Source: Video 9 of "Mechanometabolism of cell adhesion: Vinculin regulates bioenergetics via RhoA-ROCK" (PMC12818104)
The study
The authors compare parental MDA-MB-231 human breast cancer cells, which have vinculin, with a vinculin-knockout line made from them. They examine cell shape, protrusions, migration and energy metabolism, and use drugs to test the part played by Rho kinase (ROCK), a regulator of actomyosin contractility.

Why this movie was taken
It is one of four matched movies (parental or knockout cells, each with ROCK inhibitor or vehicle). This one shows parental cells on a 2D surface after 20 h in 20 µM Y-27632, a ROCK inhibitor; the drug was added long before filming, so no addition is seen. Single-panel phase contrast with a 10×/0.3 NA objective, at 37°C and 5% CO2; there is no fluorescent marker, and grey levels reflect optical phase differences. Frames are about 4 s apart for about 5 min, with a clock in seconds printed at top left. Scale bar 100 µm.

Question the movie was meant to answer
With ROCK inhibited, what shapes do parental cells have, and how do their edges and protrusions behave over a few minutes?

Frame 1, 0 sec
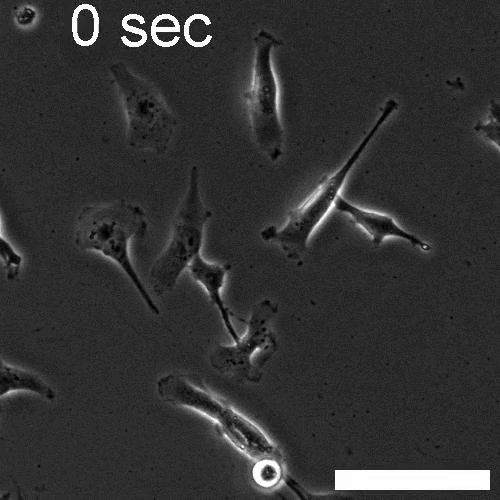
These MDA-MB-231 cells migrate as single mesenchymal cells, balancing two actin systems. Branched actin, driven by Rac and Arp2/3, pushes out thin lamellipodia, while myosin II, activated through ROCK, pulls on focal adhesions, rounds the cell body and detaches the rear. Vinculin links integrin-bound talin to actin and strengthens adhesions under load. These parental cells keep vinculin, but 20 h of Y-27632 should have lowered the tension it bears, so the movie asks what shape and edge activity remain when contractility is weak.

The population is already in an adapted, drawn-out state. Most cells are spindle-shaped or polarized, and one stretches over 100 µm, ending in a narrow process with a small adherent tip. Another has a broad, thin fan on one side of its body and a straight tail of about 50 µm on the other, as expected if the front advances while the rear fails to retract, though a single frame cannot show direction. A neighbour spreads into several flat lobes with dark, uneven margins, probably ruffles or thickened lamellipodia, so protrusive machinery seems to persist. The faint phase contrast of the flattest cells fits low tension. One round, bright cell is poorly spread, perhaps mitotic or detaching. Without the vehicle movie, I can't assign these shapes to ROCK loss alone.

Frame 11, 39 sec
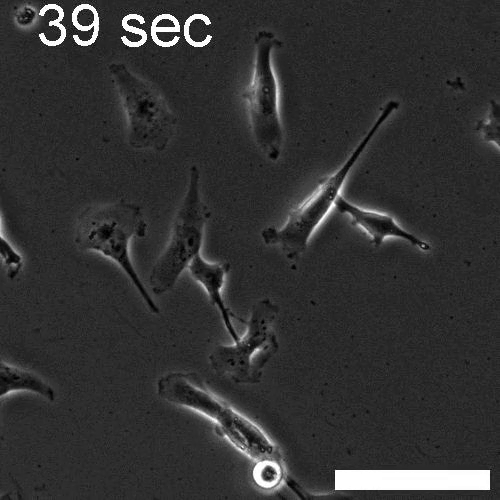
Branched-actin protrusion is probably running at the margins while the cell bodies stay put. In the many-lobed cell, the lower lobe widens by a few µm toward the left lobe, and its short, thick, dark rim gives way to a broader, flatter edge. The dark fold at the shoulder of the fan-shaped cell shifts along the margin toward the tail and gathers into a compact clump, probably a ruffle where a lamellipodium has lifted and folded back. This supports the earlier reading that the dark margins are ruffles. Rac and Arp2/3 can drive such turnover without strong ROCK-dependent contraction, though nothing here reports those proteins directly.

The thin processes barely change: the fan cell's tail and the longest cell's process keep their length and anchored tips. That fits weak rear contraction, but 39 s is too short to show failed retraction. The round cell neither spreads nor divides.

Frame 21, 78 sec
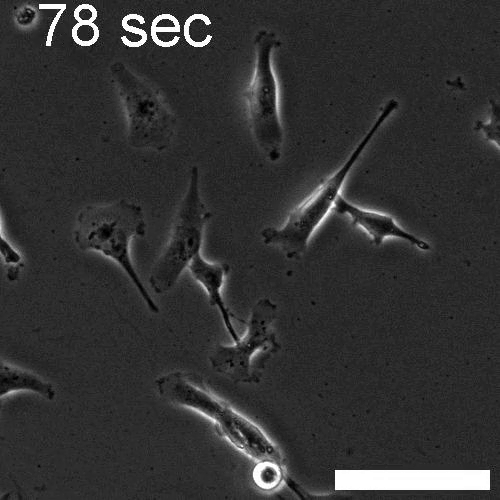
Most cells keep remodelling their margins without moving their bodies, and ruffles dissolve in one place as others form. At the broad end of the longest cell, the compact dark clump loosens and the edge flattens into a thinner lobe. In the fan-shaped cell, the shoulder clump persists almost unchanged while faint dark patches begin to appear on the opposite rim. The many-lobed cell's side lobe gains a more jagged, thickened rim, and its lower lobe makes little further net advance.

This looks like local cycles of actin assembly, lifting and collapse rather than one sustained push. Probably Arp2/3-driven growth alternates with weak attachment at the tip. With ROCK inhibited, residual myosin activity or actin treadmilling could still draw edges back.

The fan cell's tail and the long process keep their length and anchored tips over 78 s, so edge turnover is far faster than any tail retraction. That doesn't yet separate blocked retraction from ordinary slow migration. The cell cut off by the field edge nearest the fan cell reshapes a small, ruffled lobe beneath its thick body.

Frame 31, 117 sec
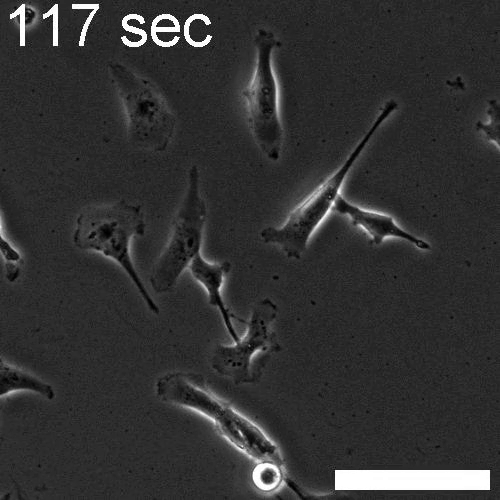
Small protrusions are being taken back while the long processes hold, so retraction still works at the scale of a few µm. The spindle cell touching the small tailed cell loses the short spur on its flank by about 100 s, leaving a smooth side. The many-lobed cell's left lobe draws in slightly, and its upper lobe trades a ragged tip for a curved, thickened rim. Such retraction may need little ROCK-driven force: membrane tension, actin disassembly and residual myosin could reclaim a poorly attached sheet.

A larger withdrawal also begins. In the cell cut off by the field edge near the fan cell, the thick body starts to draw back, by about 1 µm over these 39 s, while a thin, ruffled lobe stays spread in front of it. Body and sheet can therefore move separately.

The broad end of the elongated cell beside the round cell first gathers a dark fold at one corner, which then spreads into an arc along the rim without net advance. The fan cell's side rim likewise becomes a more continuous dark line. Both look like ruffles spreading along the edge, supporting local actin cycling over steady advance.

The fan's tail and the longest process remain anchored. Stronger adhesion or a more stable internal scaffold may preserve them, but neither is visible here.

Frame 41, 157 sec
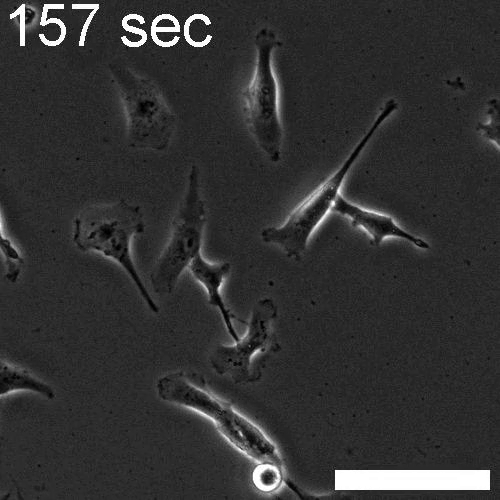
Protrusion and ruffling continue at separate sites on the same cells, without coordinating into forward movement. The spindle cell that lost its flank spur now spreads a thin sheet from its lower end. One corner creeps out by roughly 2 µm, so the rounded end becomes square by about 137 s, then it largely pauses. A short burst like this suggests local branched-actin growth that stops when assembly slows or new adhesions fail to mature, though neither is visible.

The fan cell's side ruffle, opposite the shoulder clump, grows darker and longer, now running unbroken round to the lower corner, while the outline moves out only slightly. The elongated cell beside the round cell keeps a folded rim at its broad end, and thin scallops reshape along its adjoining flank. These changes fit repeated lifting and folding of weakly held sheets.

The long tails and their tips still hold. The cell at the field edge near the fan cell continues to draw back its thick body, by about another 1 µm, leaving its ruffled lobe behind. The round cell remains unspread but has slid about 2.5 µm since the start, as expected of a rounded cell with little attachment.

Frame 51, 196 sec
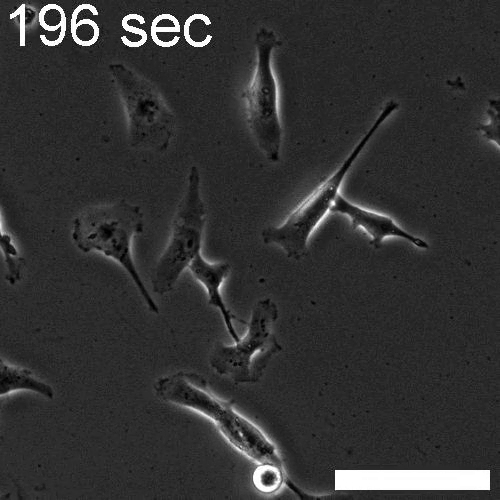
The elongated cell beside the round cell resumes protrusion at its broad end, where folding had dominated. The dark fold holds its place until about 176 s. A thin sheet then appears beyond it and moves out by roughly 2-3 µm by 196 s, acquiring its own scalloped rim. Probably new branched actin is growing from membrane still attached beneath or beside the ruffle, so a fold need not end protrusion at that site. The cell body does not follow.

The many-lobed cell's side lobe turns from a ragged, thickened rim into a flatter sheet with a pointed corner, consistent with a lifted edge settling back onto the substrate. The fan cell's side rim breaks into several scallops and shifts outward only slightly.

The cell at the field edge near the fan cell gives the clearest retraction. Its thick body draws back by about 2.4 µm in these 39 s, faster than before, while the thin lobe it leaves behind widens and ruffles. Some cells can therefore still pull in a body, perhaps with residual or ROCK-independent myosin, although its other end lies out of view and it may simply be migrating away.

The fan's tail and the longest process still hold their tips at 196 s, so retraction is uneven between cells. Slow migration could explain the held tails too.

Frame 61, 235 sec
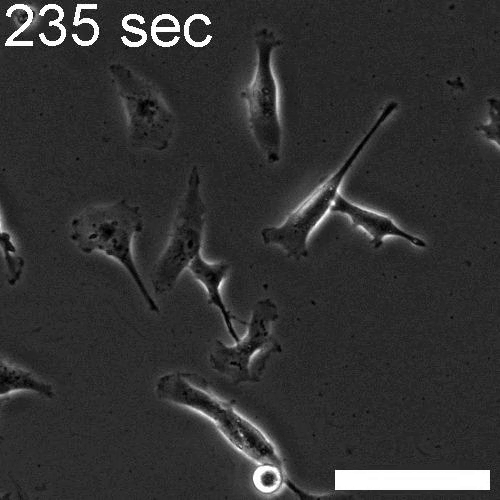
Protruded sheets are folded back toward the cell as fast as they formed. In the elongated cell beside the round cell, the sheet that had just advanced is drawn in by about 3 µm within roughly 15-20 s. Its dark fold sweeps inward from the edge at around 0.2 µm/s, and by 235 s the broad end is a smoother arc. Such rearward sweeping probably follows the backward flow of lamellipodial actin. In fibroblast lamellipodia that flow depends mainly on actin turnover, and Y-27632 slows it by only about a quarter (PMC5299216), so it can persist here with ROCK inhibited.

In the pale, flat cell above the fan cell, a dark fold instead thickens and stays. It runs along one lower corner at 196 s, then curls into a crescent around that corner by about 216 s and is still there at 235 s, with little net advance. This looks like a long-lived ruffle rather than a brief flicker.

The many-lobed cell's left lobe becomes more concave with a sharper upper corner, probably because that corner advances while the edge between attached points lags. The spindle cell's narrow upper tip begins to widen. The field-edge cell's body draws back a further 1.6 µm or so.

The fan's tail and the longest process still hold.

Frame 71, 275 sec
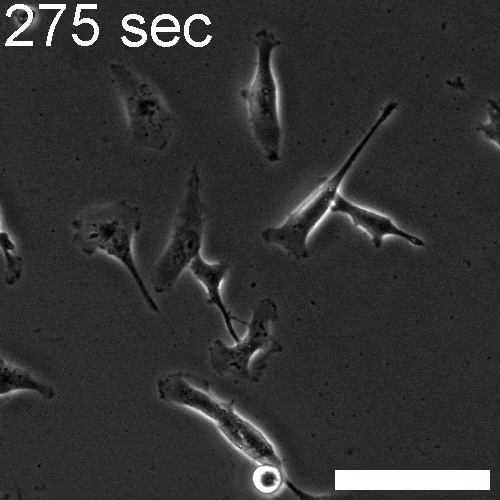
Protrusion now runs at flanks, ends and hollows of the same cells, while most bodies stay put. In the elongated cell beside the round cell, the broad end keeps folding near its earlier limit, and the thin sheet along the adjoining flank gains a clearer dark rim, a sharper corner and a small spike farther back. With weaker ROCK-driven cortical tension, side protrusions may be less suppressed, though this movie alone can't test that.

The many-lobed cell makes the largest gain: its left lobe fills the hollow between two corners, advancing there by roughly 4-5 µm by about 267 s to give a nearly straight edge. New actin growth probably bridges the two attached points. The central spindle cell's upper end, until recently a thin process about 4 µm wide, opens to about 6 µm with dark folds on both sides, so a narrow, apparently trailing end can switch to ruffling.

The fan cell's side rim breaks into separate dark clumps, which shift inward by up to 2 µm in places. At the edge of the field, the tapered cell's tip thickens into a blunt knob without extending, perhaps a small ruffle on an anchored end.

The fan's tail and the longest process still hold after 275 s. That remains compatible with weak rear contraction, but does not demonstrate it.

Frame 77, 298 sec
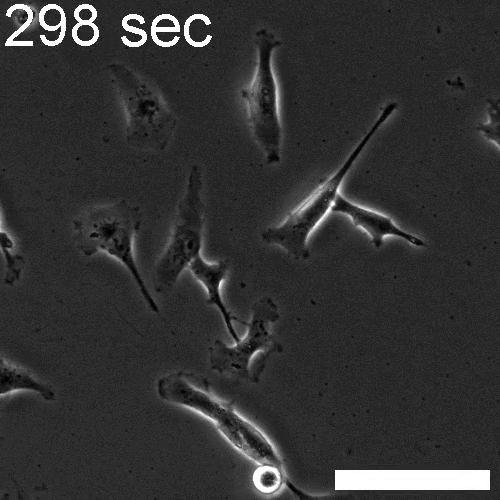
The cells end the movie as they began, rebuilding thin margins around bodies that mostly stay put. In the pale, flat cell, the dark fold that has occupied the lower corner straightens into a short bar, then fades from about 282 s into a thinner edge with no clear advance. A ruffle that lasts this long at one corner suggests a persistent site of actin assembly, probably with weak attachment, rather than random flicker. The upright spindle cell broadens its lower tip and creeps out by 1-2 µm, so even a narrow end can still protrude. The many-lobed cell's upper lobe turns from a smooth curve to a scalloped rim.

After 298 s, the fan's tail and the longest process are still anchored. The small cell touching the longest cell has nevertheless drawn in its free tip by about 3 µm, mostly in the second half of the movie, and the field-edge cell has withdrawn its body by more than 7 µm while leaving a ruffled lobe. The round cell is still unspread and has slid about 4 µm in all. These ROCK-inhibited cells therefore combine elongated or lobed shapes with active, local edge turnover, and retraction survives in some cells. Whether ROCK inhibition causes the lasting tails, or vinculin matters here, needs matched cells and longer tracking.

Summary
These mesenchymal cells move by coupling actin growth at the edge to adhesion and to actomyosin pulling, which vinculin helps transmit. Under long ROCK inhibition, they ruffle and protrude locally while most bodies stay almost in place. By 39 s the many-lobed cell widens its lower lobe; by 78 s the longest cell's compact fold loosens. By about 100 s the central spindle cell has lost a flank spur, and by 137 s its lower end has briefly spread. The elongated cell beside the round cell pushes a sheet beyond a fold between about 176 and 196 s, then folds it back by about 3 µm within 15-20 s. The pale cell holds one corner ruffle from about 170 to 282 s. By about 267 s the many-lobed cell fills the hollow of its left lobe. The fan cell's tail and the longest process keep their anchored tips to 298 s, but a cell at the field edge draws its body back by more than 7 µm, mainly from 78 to 235 s. Probably branched actin drives the edge cycling, but neither actin, adhesions nor myosin activity is reported.

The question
ROCK-inhibited parental cells are mostly elongated: spindles, a fan with a straight tail, a cell with a long narrow process and a many-lobed cell, plus one unspread round cell. Their overall shapes persist from 0 to 298 s. Edges form thin sheets and folds that advance, fold and sweep back within tens of seconds, while the two longest tails hold. The matched vehicle field has more compact cells on a rough outline measure (median length about 40 against 60 µm), but they also ruffle, so ruffling is not created by the drug. There one spindle cell snaps in a tail by about 17 µm within about 25 s and rounds up, and another loses its tail; no such snap occurs here. In other cells, Y-27632 lengthens trailing ends (monocytes, PMC4848558). The movie answers the descriptive question clearly for this field. It answers only partly what ROCK inhibition does, because each condition is one field of about a dozen measured cells and five minutes is too short to judge failed tail retraction.

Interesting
1. Retraction survives in some cells: the field-edge body withdraws at up to about 4 µm/min, and the small cell touching the longest cell draws in its free tip by about 3 µm. In the matched knockout movie with ROCK inhibitor, a spindle's tail also shortens by about 15 µm, gradually over the whole film. ROCK may set the speed of release rather than whether it happens. I am sure of the movements, unsure of cause. Test: track tips for hours with paxillin and myosin light-chain reporters, adding blebbistatin.

2. The fan cell's shoulder beside its tail withdraws by about 4 µm by 298 s, while its opposite margin advances until about 235 s, then partly recedes. The two sides may compete for actin or membrane, or simply fluctuate independently. I am fairly sure of the shoulder, unsure of coupling. Test: correlate edge velocities across many cells, then activate Rac locally on one side.

3. Folds at the elongated cell's end sweep inward at about 0.2 µm/s, whereas the pale cell's ruffle stays at one corner for nearly two minutes. Rearward flow that needs little myosin (PMC5299216) could explain the first; persistent Rac or Arp2/3 activity, or poor adhesion, the second. Test: actin speckle imaging with Rac and adhesion reporters, plus Arp2/3 inhibition.

